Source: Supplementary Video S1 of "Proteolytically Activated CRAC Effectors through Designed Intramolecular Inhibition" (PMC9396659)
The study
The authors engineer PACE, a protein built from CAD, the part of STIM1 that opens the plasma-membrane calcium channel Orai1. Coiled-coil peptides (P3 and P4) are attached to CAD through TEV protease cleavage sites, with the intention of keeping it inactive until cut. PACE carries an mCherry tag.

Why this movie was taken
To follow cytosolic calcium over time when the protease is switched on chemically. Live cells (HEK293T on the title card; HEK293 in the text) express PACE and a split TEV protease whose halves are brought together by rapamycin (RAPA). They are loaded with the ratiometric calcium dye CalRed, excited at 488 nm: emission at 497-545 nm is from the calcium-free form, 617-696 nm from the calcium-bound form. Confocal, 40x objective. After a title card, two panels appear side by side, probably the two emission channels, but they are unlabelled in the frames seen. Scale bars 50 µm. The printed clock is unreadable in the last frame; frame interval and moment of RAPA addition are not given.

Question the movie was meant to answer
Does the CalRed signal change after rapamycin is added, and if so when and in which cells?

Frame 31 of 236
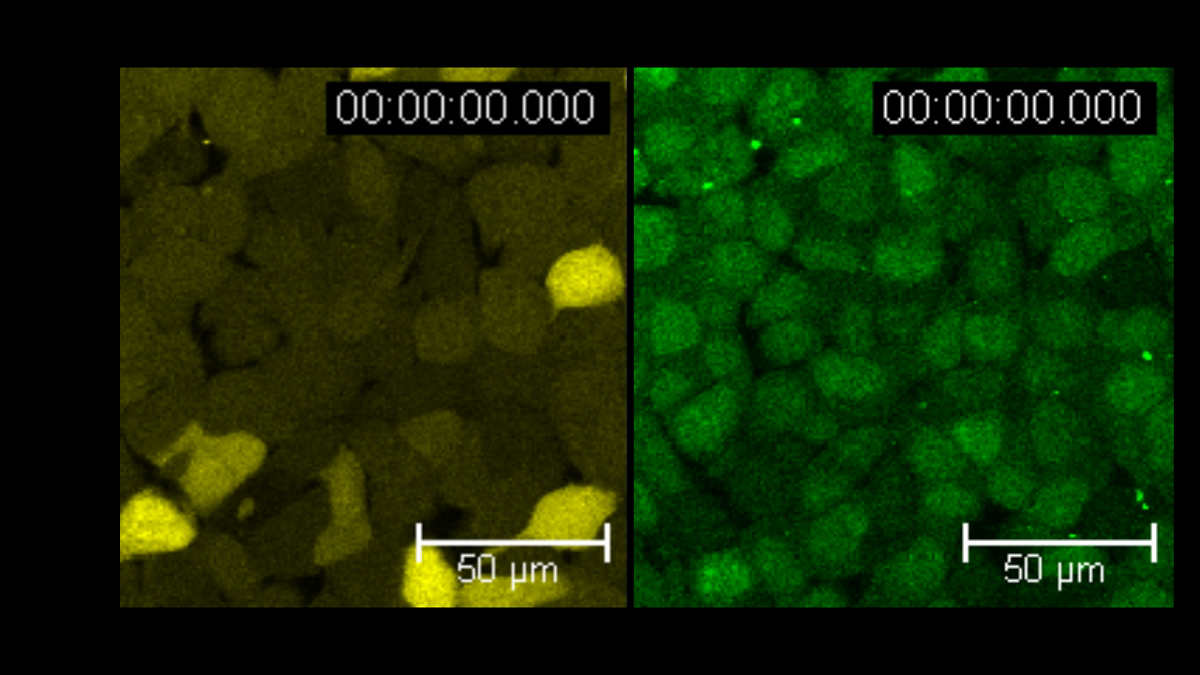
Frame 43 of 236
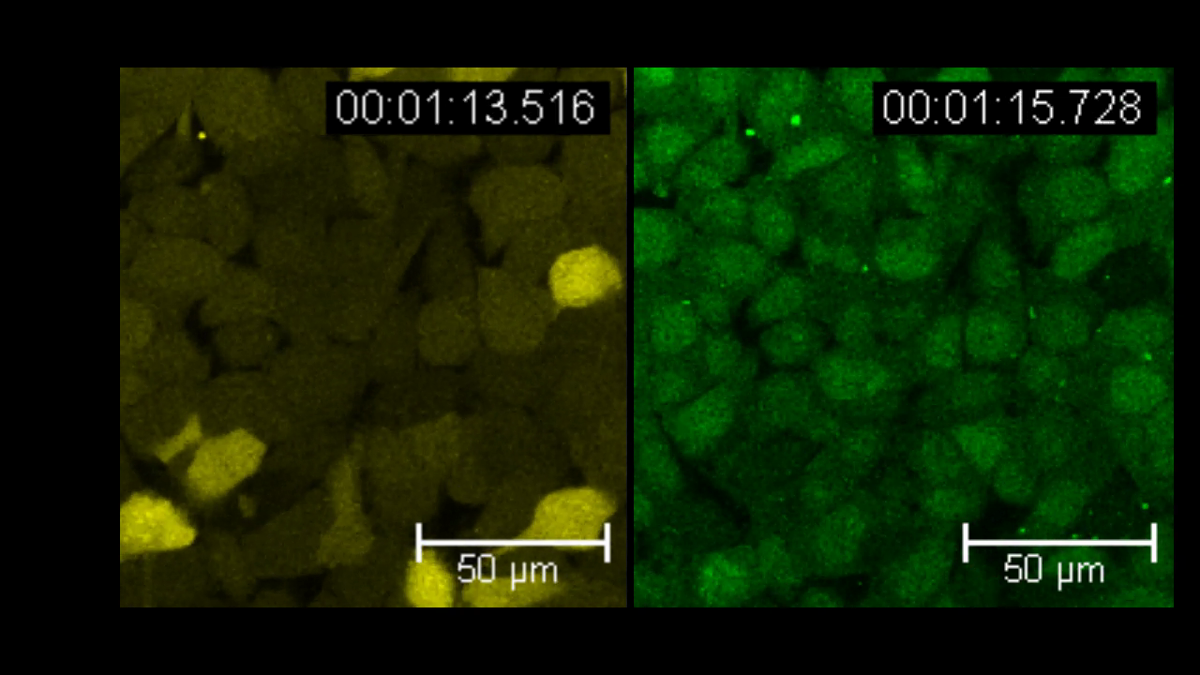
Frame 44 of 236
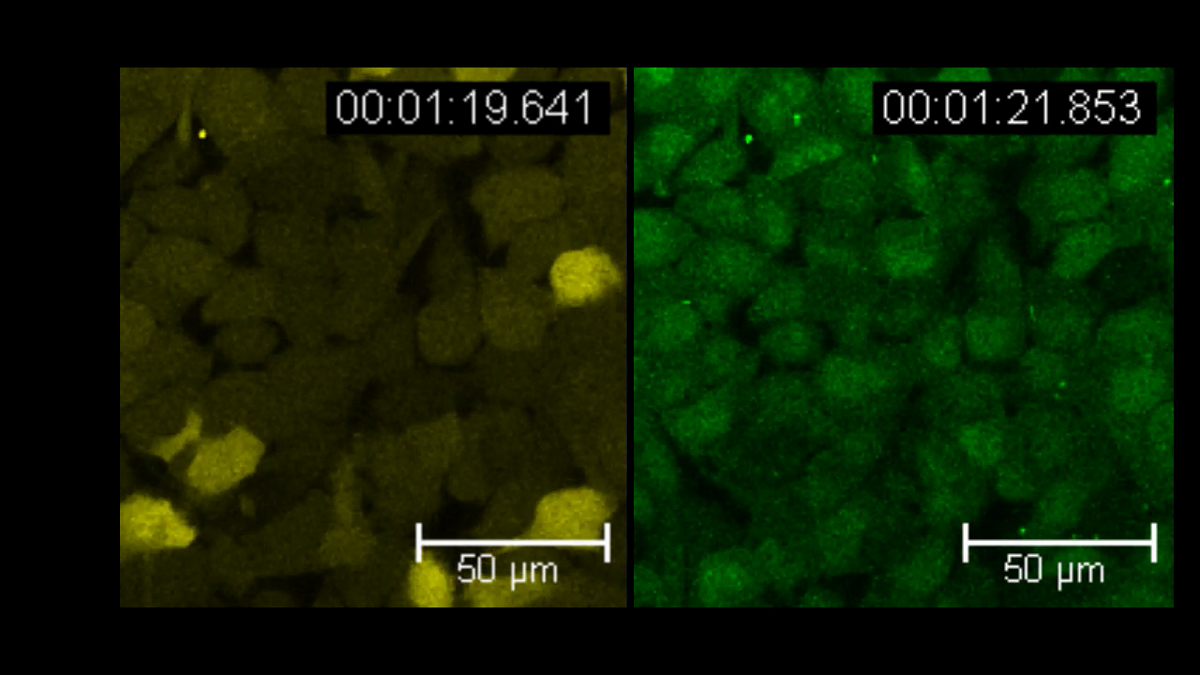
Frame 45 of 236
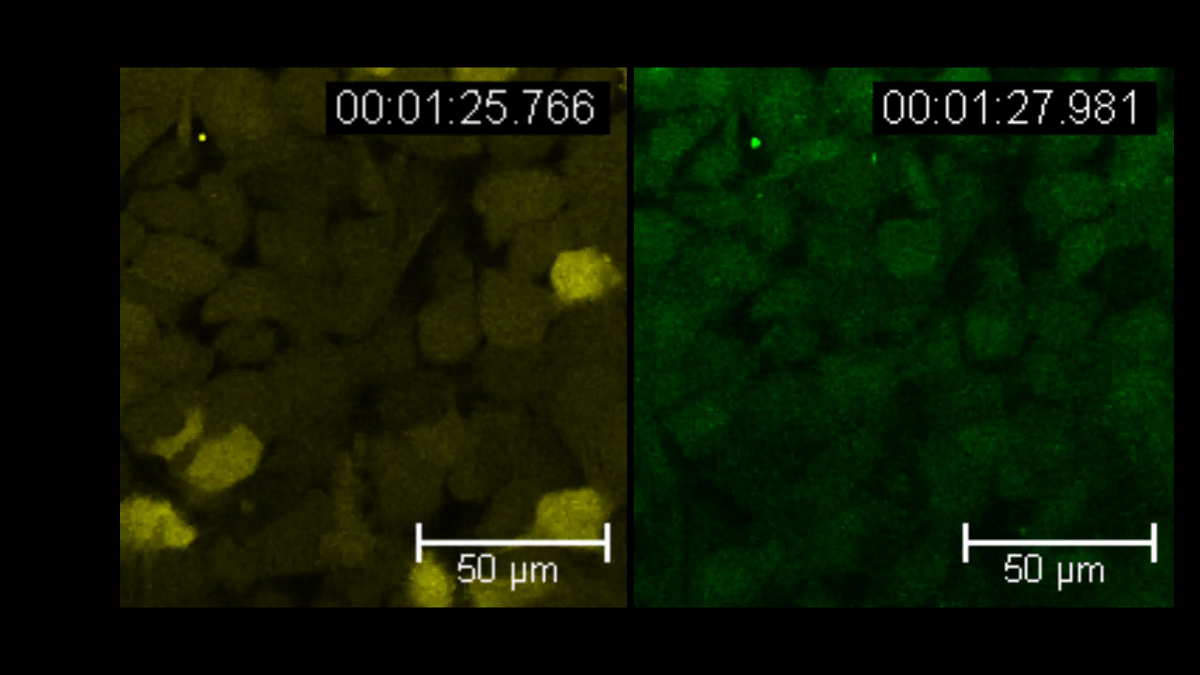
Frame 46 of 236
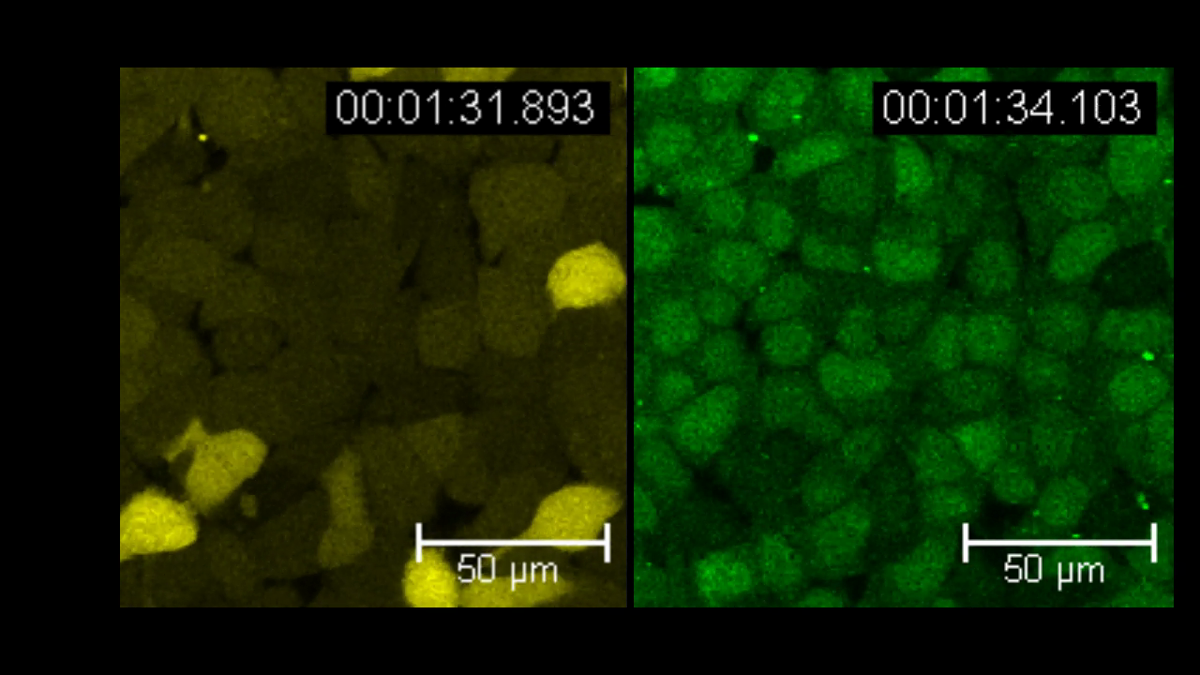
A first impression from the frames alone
Cells with the most elevated resting signal lose it first and then respond clearly, suggesting a leak that marks PACE-competent cells. At clock zero the central-right pair and the elongated cell are visibly above their dim neighbours in the probable calcium-bound band. By about 3:10–4:36 they dim there while calcium-free emission rises, so at least part of the early signal was calcium rather than mCherry. The pair is then among the first to brighten again, already distinct at 5:49 (frame 88). Cells with more PACE could leak more at rest and need less cleavage to respond. That link is inference; such cells could instead have weak calcium pumps.

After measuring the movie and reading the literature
Calcium-high cells dip, then respond more strongly
Almost every cell's calcium signal dips and then rises after the drug is added; moderately elevated cells mostly rise more but not earlier, and without a separate marker image nobody can say whether a leaky engineered protein is the cause.

What cannot be tested comes first. No mCherry image, vehicle-only movie or untransfected field was supplied, so neither PACE content nor leak was measured. The timing part of the claim could be tested and failed.

In the rapamycin movie the dip belongs to nearly everyone: 96% of 46 cells lose more than a tenth of their red/green ratio by 3-5 minutes, and 98% regain more than 15%. Red and green move oppositely in 96% of 45 nuclei, as a ratiometric dye should, so focus or bleaching is unlikely before about 7 minutes.

The named cells differ among themselves. The elongated cell and the right cell of the pair fall deeply and recover; half of the right cell's red excess disappears and returns, which stable mCherry cannot do. The left cell is mid-ranked. Among the 12 highest-start nuclei, 11 fall more than the median cell and 9 rise more, but only 5 start before the median and only 5 do all three. A fixed background of 0.20-0.25 in the ratio removes the size correlations, so this movie alone is weak evidence.

The abscisic-acid movie is stronger for the rise. Eleven of 12 moderately elevated ROIs end above 1.75 times their start, against 9 of 80 dimmer ones; two of the 12 trackers merged, so this is at most 11 cells. The result survives other tier limits and background subtraction. The deeper fall, 10 of 12 against 17 of 80, does not survive subtraction. Onset is not earlier, the brightest cells stay flat, and among cells picked for red brightness there is no trend. Much red excess also remains at the trough, so mCherry probably contributes.

The source paper plots the dip and rise for mCherry-positive regions with both inducers, normalised to the start, and its text mentions only the later influx. Its untreated control lacks the dip. The dip with two unrelated inducers argues against a rapamycin-specific effect; recovery from handling is my inference. Uncleaved PACE is not silent at low dose in luciferase assays, so leak is plausible.

Leak from caged STIM1 fragments is known: the OptoSTIM1 paper relates basal calcium to expression, stimulated calcium and activation time. This would be one more case.

I conclude that moderately elevated cells respond more strongly, not first. Raised resting calcium is about 60% likely and PACE leak as its cause about 30%. Imaging mCherry at 561 nm before dye loading, with a vehicle-only movie, would decide it.

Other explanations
1. mCherry bleed-through merely marks transfected cells, which later respond. For: PACE carries mCherry; brightest cells nearly constant. S2 tier keeps most of its red excess at the trough (e.g. 83 > 53, 47 > 38, 38 > 37). Against as full account: excess falls while green rises in most elevated cells. As main reason elevated cells are the responders, about 40%.
2. Fixed background plus one shared time course. For: subtraction abolishes S1 correlations and the S2 fall difference; common mode 75% and 68%. Against: S2 end rise survives subtraction. About 45% for the S1 correlations, 10% for the S2 rise.
3. Weak calcium clearance or damaged cells: untestable here, about 15%.
4. Rapamycin acting on its native targets as cause of the dip: ABA gives it too; about 5%.
5. Focus or bleaching: opposite red and green changes argue against it before about frame 98; later green loss and opening gaps are partly focus.
Rivals overlap, so the figures do not sum to 100%.

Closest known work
Nearest: PMC6954201 (opened), OptoSTIM1/monSTIM1. Excess expression of a STIM1-fragment tool raises basal calcium in the dark; basal calcium correlates with expression; Fig. 1c,d plots dark calcium against stimulated calcium and half-activation time (caption read, plots not seen). Same: leak of a caged STIM1 activator and basal-versus-response analysis. Left as new: a protease-gated coiled-coil tool, the post-addition dip being deeper in elevated cells, and unresponsive brightest cells; none shown to be due to PACE.
PMC4737651 (opened), Opto-CRAC: constructs screened for dark activity; no per-cell prediction seen.
PMC7801460 (opened), LOCa: caged ORAI1 with dark activation reduced; different molecule.
PMC9396659 (opened): source, bulk PACE background.
PMC2670439 was tried and is not in the open collection.

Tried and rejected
Earlier onset or earlier loss in elevated cells: not found in the nuclear ROIs of either movie. In the S2 yellow-blob set the onset test gave p=0.03, but with only 2 comparison ROIs it is not usable. Focus/bleaching as sole cause of the dip: rejected by opposite red and green changes. Regression to the mean: alternate-frame halves keep the fall correlation, reliability 0.99. Position in field: no relation to rise (rho 0.12, 0.10). Named-cell dependence: amplitude correlation survives. Duplicate frames: none. Saturation below 0.2% of pixels, though the brightest cells approach the display ceiling. Dropped S1 tracks: 30, 1, 15, 11, 44. One pair of S2 trackers merged.

